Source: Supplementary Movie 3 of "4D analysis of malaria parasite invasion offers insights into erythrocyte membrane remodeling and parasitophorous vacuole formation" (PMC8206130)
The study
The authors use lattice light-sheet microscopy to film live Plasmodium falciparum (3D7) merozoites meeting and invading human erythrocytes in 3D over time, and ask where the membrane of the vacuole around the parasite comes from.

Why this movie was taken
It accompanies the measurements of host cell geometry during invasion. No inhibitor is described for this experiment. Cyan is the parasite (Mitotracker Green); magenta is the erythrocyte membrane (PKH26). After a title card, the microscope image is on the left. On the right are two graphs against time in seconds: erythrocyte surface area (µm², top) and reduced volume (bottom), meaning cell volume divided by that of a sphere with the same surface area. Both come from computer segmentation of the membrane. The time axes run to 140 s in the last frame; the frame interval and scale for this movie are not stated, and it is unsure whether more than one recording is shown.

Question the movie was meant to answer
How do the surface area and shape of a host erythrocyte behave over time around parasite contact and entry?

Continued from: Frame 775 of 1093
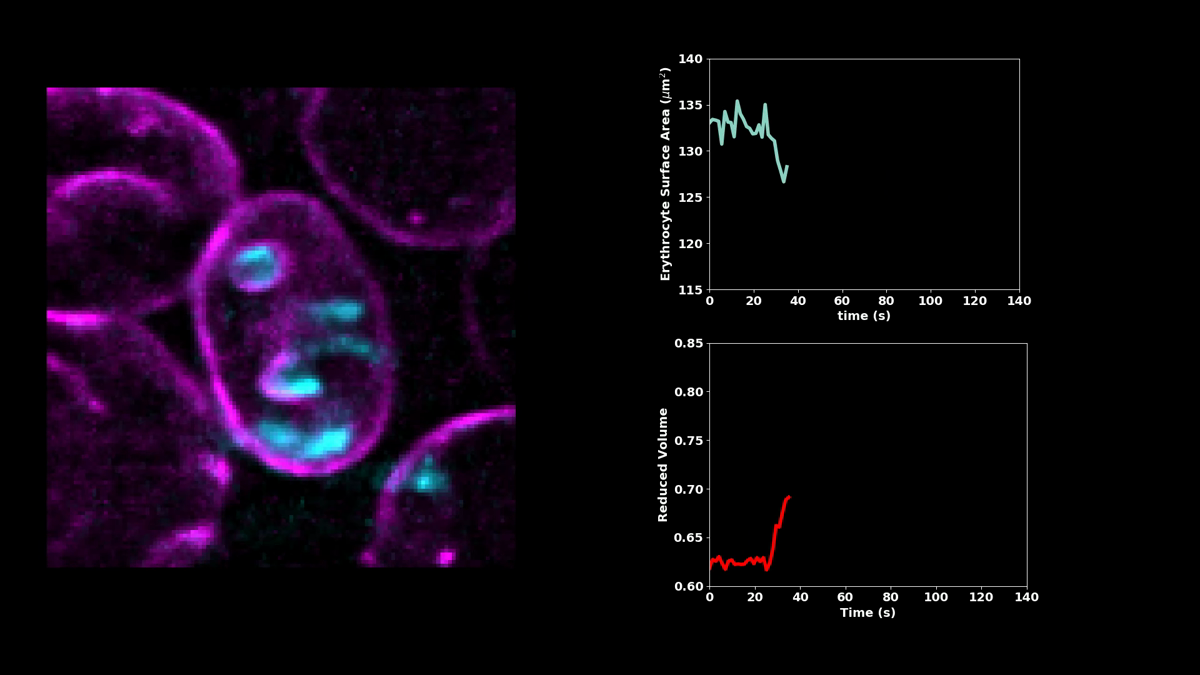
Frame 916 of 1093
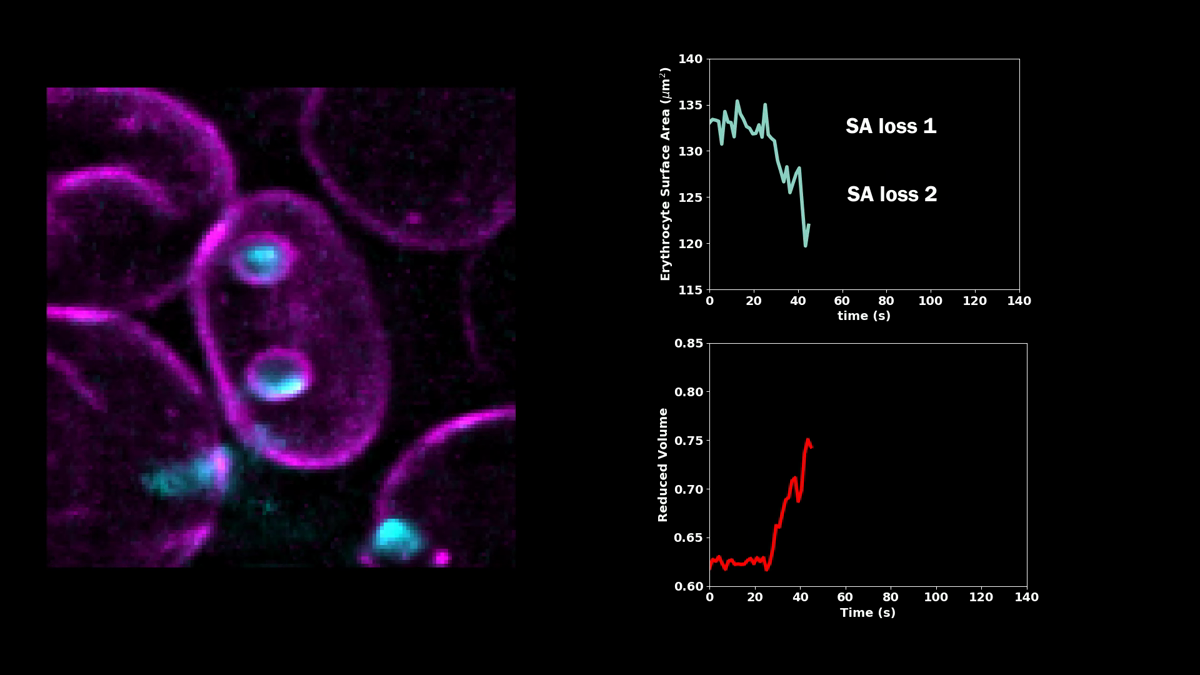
The erythrocyte now holds two merozoites in separate vacuoles, confirming the double invasion, and has paid for them in two steps. The vacuole that already looked ringed is marked sealed near 36 s, with area down from about 133 to 126–128 µm². The second parasite still sits in an open PKH26 cup until about 39 s. By 43 s PKH26 surrounds it and sealing is marked, as area drops to 120–122 µm² within a few seconds; its vacuole then rounds up. Steps of roughly 6 and 7 µm² each match one vacuole, so the cost scales with parasite number, as expected if host bilayer is the main source. The second level rests on few points and could partly rebound.

Reduced volume reaches about 0.745, implying 93–94 fL, so area loss explains most of the rise. The other merozoites have left this cell for the gap and neighbouring margins, so they had only lain on its surface.

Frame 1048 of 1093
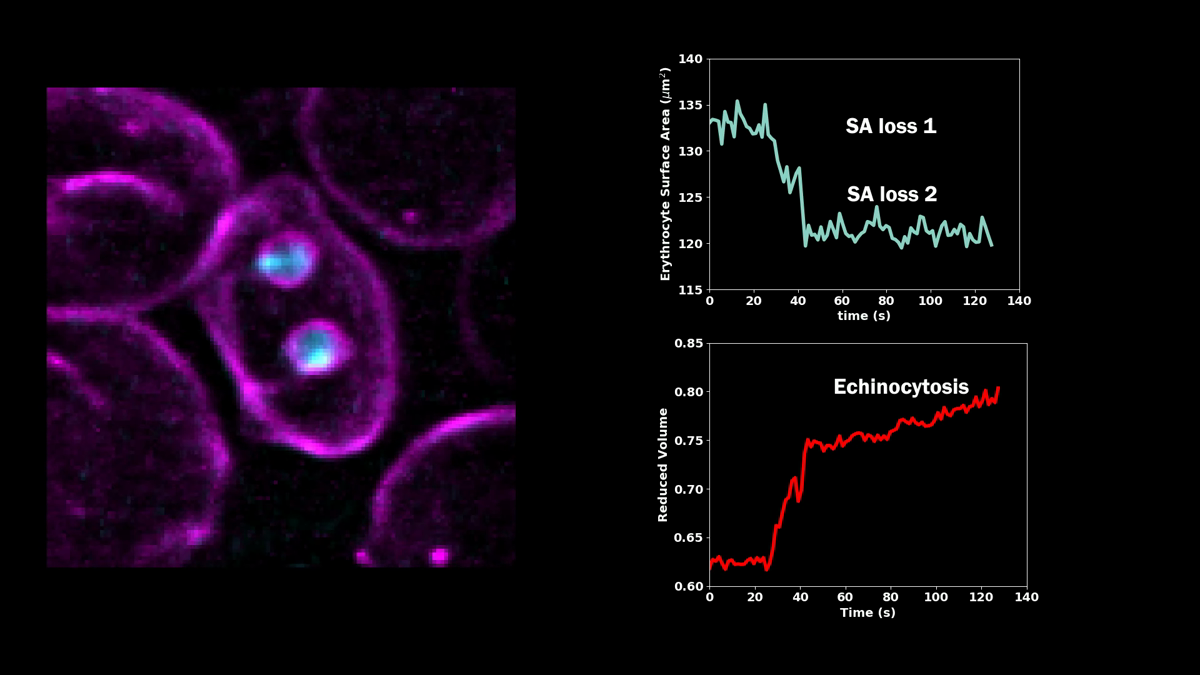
The doubly invaded erythrocyte keeps its surface deficit and now begins to crenate. Area stays near 121 µm² until about 128 s, so the second step does not rebound: the host has lost about 12 µm², or 9%, roughly 6 µm² per vacuole. Both PKH26-ringed vacuoles persist and now lie closer together. Their clearance from the outline does not prove detachment, because they could still lie under the membrane above or below this plane. One free merozoite stays on the host's end from about 61 to 80 s and a second crosses its side near 73–80 s, but both leave without a pocket or an area change, so contact alone costs no membrane.

The movie labels echinocytosis from about 63 s, 20–25 s after sealing, yet this plane shows it clearly only after about 113 s, as the outline becomes angular with a blunt corner, thickened, probably folded membrane and, by about 125 s, a low bulge at one end. Earlier work put its onset 31–38 s after entry and proposed that rhoptry lipids expanding the outer leaflet cause it (PMC4344246). Nothing here reports lipids or calcium. Reduced volume creeps from 0.745 to 0.80, implying 94 to 99 fL. The host may be rounding and swelling slightly, but segmentation smoothing over folds could contribute, so this rise doesn't reveal the mechanism.

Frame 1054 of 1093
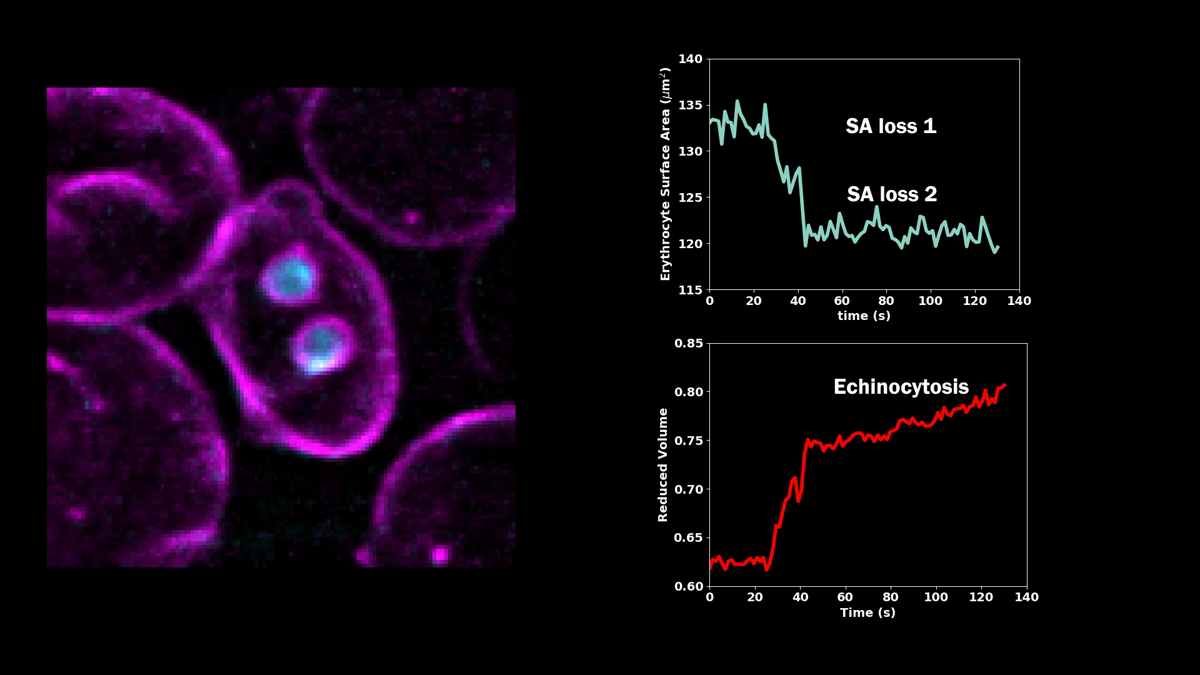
The doubly invaded erythrocyte continues to crenate: within about 3 s the low bulge already present at its end, between the neighbouring cells, sharpens into a small rounded knob with a pinched base. The knob is outlined by PKH26 and encloses a dark lumen but no Mitotracker Green, so it is probably a blunt host projection rather than a third parasite, though a shift in the imaged plane could also make it look more distinct. In other work, such projections form when the outer leaflet gains area relative to the inner one, held back by spectrin; ion and water loss can add to this.

The area stays within noise near 119–120 µm², so the knob costs no measurable bilayer. Reduced volume nudges to about 0.805, still implying roughly 99 fL, so dehydration is again not seen.

Both vacuoles stay sealed, and their centres draw about 15% closer in this plane. In the one nearer the knob, Mitotracker Green swings from one side to the other while its PKH26 ring turns briefly angular, then rounder with a small point. The parasite is probably still rotating or flexing inside.

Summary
A *P. falciparum* merozoite drives itself into a red cell that cannot engulf it; from other work, an actomyosin motor pulls it through a moving junction. In the first recording, the host held about 154 µm² while one merozoite touched and briefly indented its margin at 88–92 s. Area fell from about 94 s as a pocket formed, the vacuole was marked sealed near 104 s, and area settled at about 147 µm² through 230 s. In the second, two merozoites entered one erythrocyte: area stepped from 133 to about 127 µm² around sealing near 36 s, then to about 121 µm² near 43 s, and stayed near 119–121 µm² to about 130 s. PKH26 lined all three vacuoles, so host bilayer is probably their main source. Reduced volume rose from 0.665 to about 0.745 in the first host and from 0.62 to 0.805 in the second. The doubly invaded cell became angular after about 113 s, with a knob at one end that was distinct only briefly; the first showed no obvious crenation.

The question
Host area holds steady while merozoites drift over, touch or indent the cell, drops over about 3–12 s around each entry, and does not recover. The loss is about 6–7 µm² per parasite, close to one vacuole's worth. Frames 262–631 show this for one parasite and frames 775–1054 for two. The movie answers the area question clearly for these two cells, but the shape question only partly. Reduced volume rises sharply with entry in the second host, as its dimple fades, yet it drifts up before entry in the first and after area has settled in both. A side view in the study's Supplementary Movie 1, apparently of the same double invasion, shows the dimple flattening and the cell rounding up, so some of the rise is probably real. Two recordings without an uninvaded control cannot exclude segmentation drift, and parasite-derived lipid is unlabelled, so some contribution remains possible.

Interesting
The second merozoite sealed only about 7 s after the first, so one invasion did not immediately block another. Both already had host membrane gathered beside them by 23–24 s, so the second was probably committed before the first sealed. A later merozoite sat on the same host for nearly 20 s without entering. I am confident of the sequence, not of its meaning. Comparing double-entry frequency with that expected from independent contacts would test for facilitation or exclusion.

Mitotracker Green shifted within sealed vacuoles while their PKH26 outlines changed shape, making about half a turn between roughly 165 and 190 s in the first host. This suggests that parasites keep rotating or flexing, and the study's Supplementary Movie 2 labels similar motion as spinning. Confidence is moderate, since focus could contribute. An apical marker tracked in 3D, with actin or myosin inhibition, would separate motor activity from passive motion.

Reduced volume rose from 0.745 to 0.805 while the doubly invaded cell crenated at nearly constant area, implying apparent swelling from 94 to 99 fL rather than dehydration. Rounding up is visible in the side view, but confidence in a true volume gain is low because segmentation may smooth over folds. Earlier work proposes rhoptry lipids in the outer leaflet as the trigger of crenation (PMC4344246). A cytosolic volume dye, calcium imaging and blocking Gardos potassium channels would help distinguish water movement from bilayer-driven shape change.

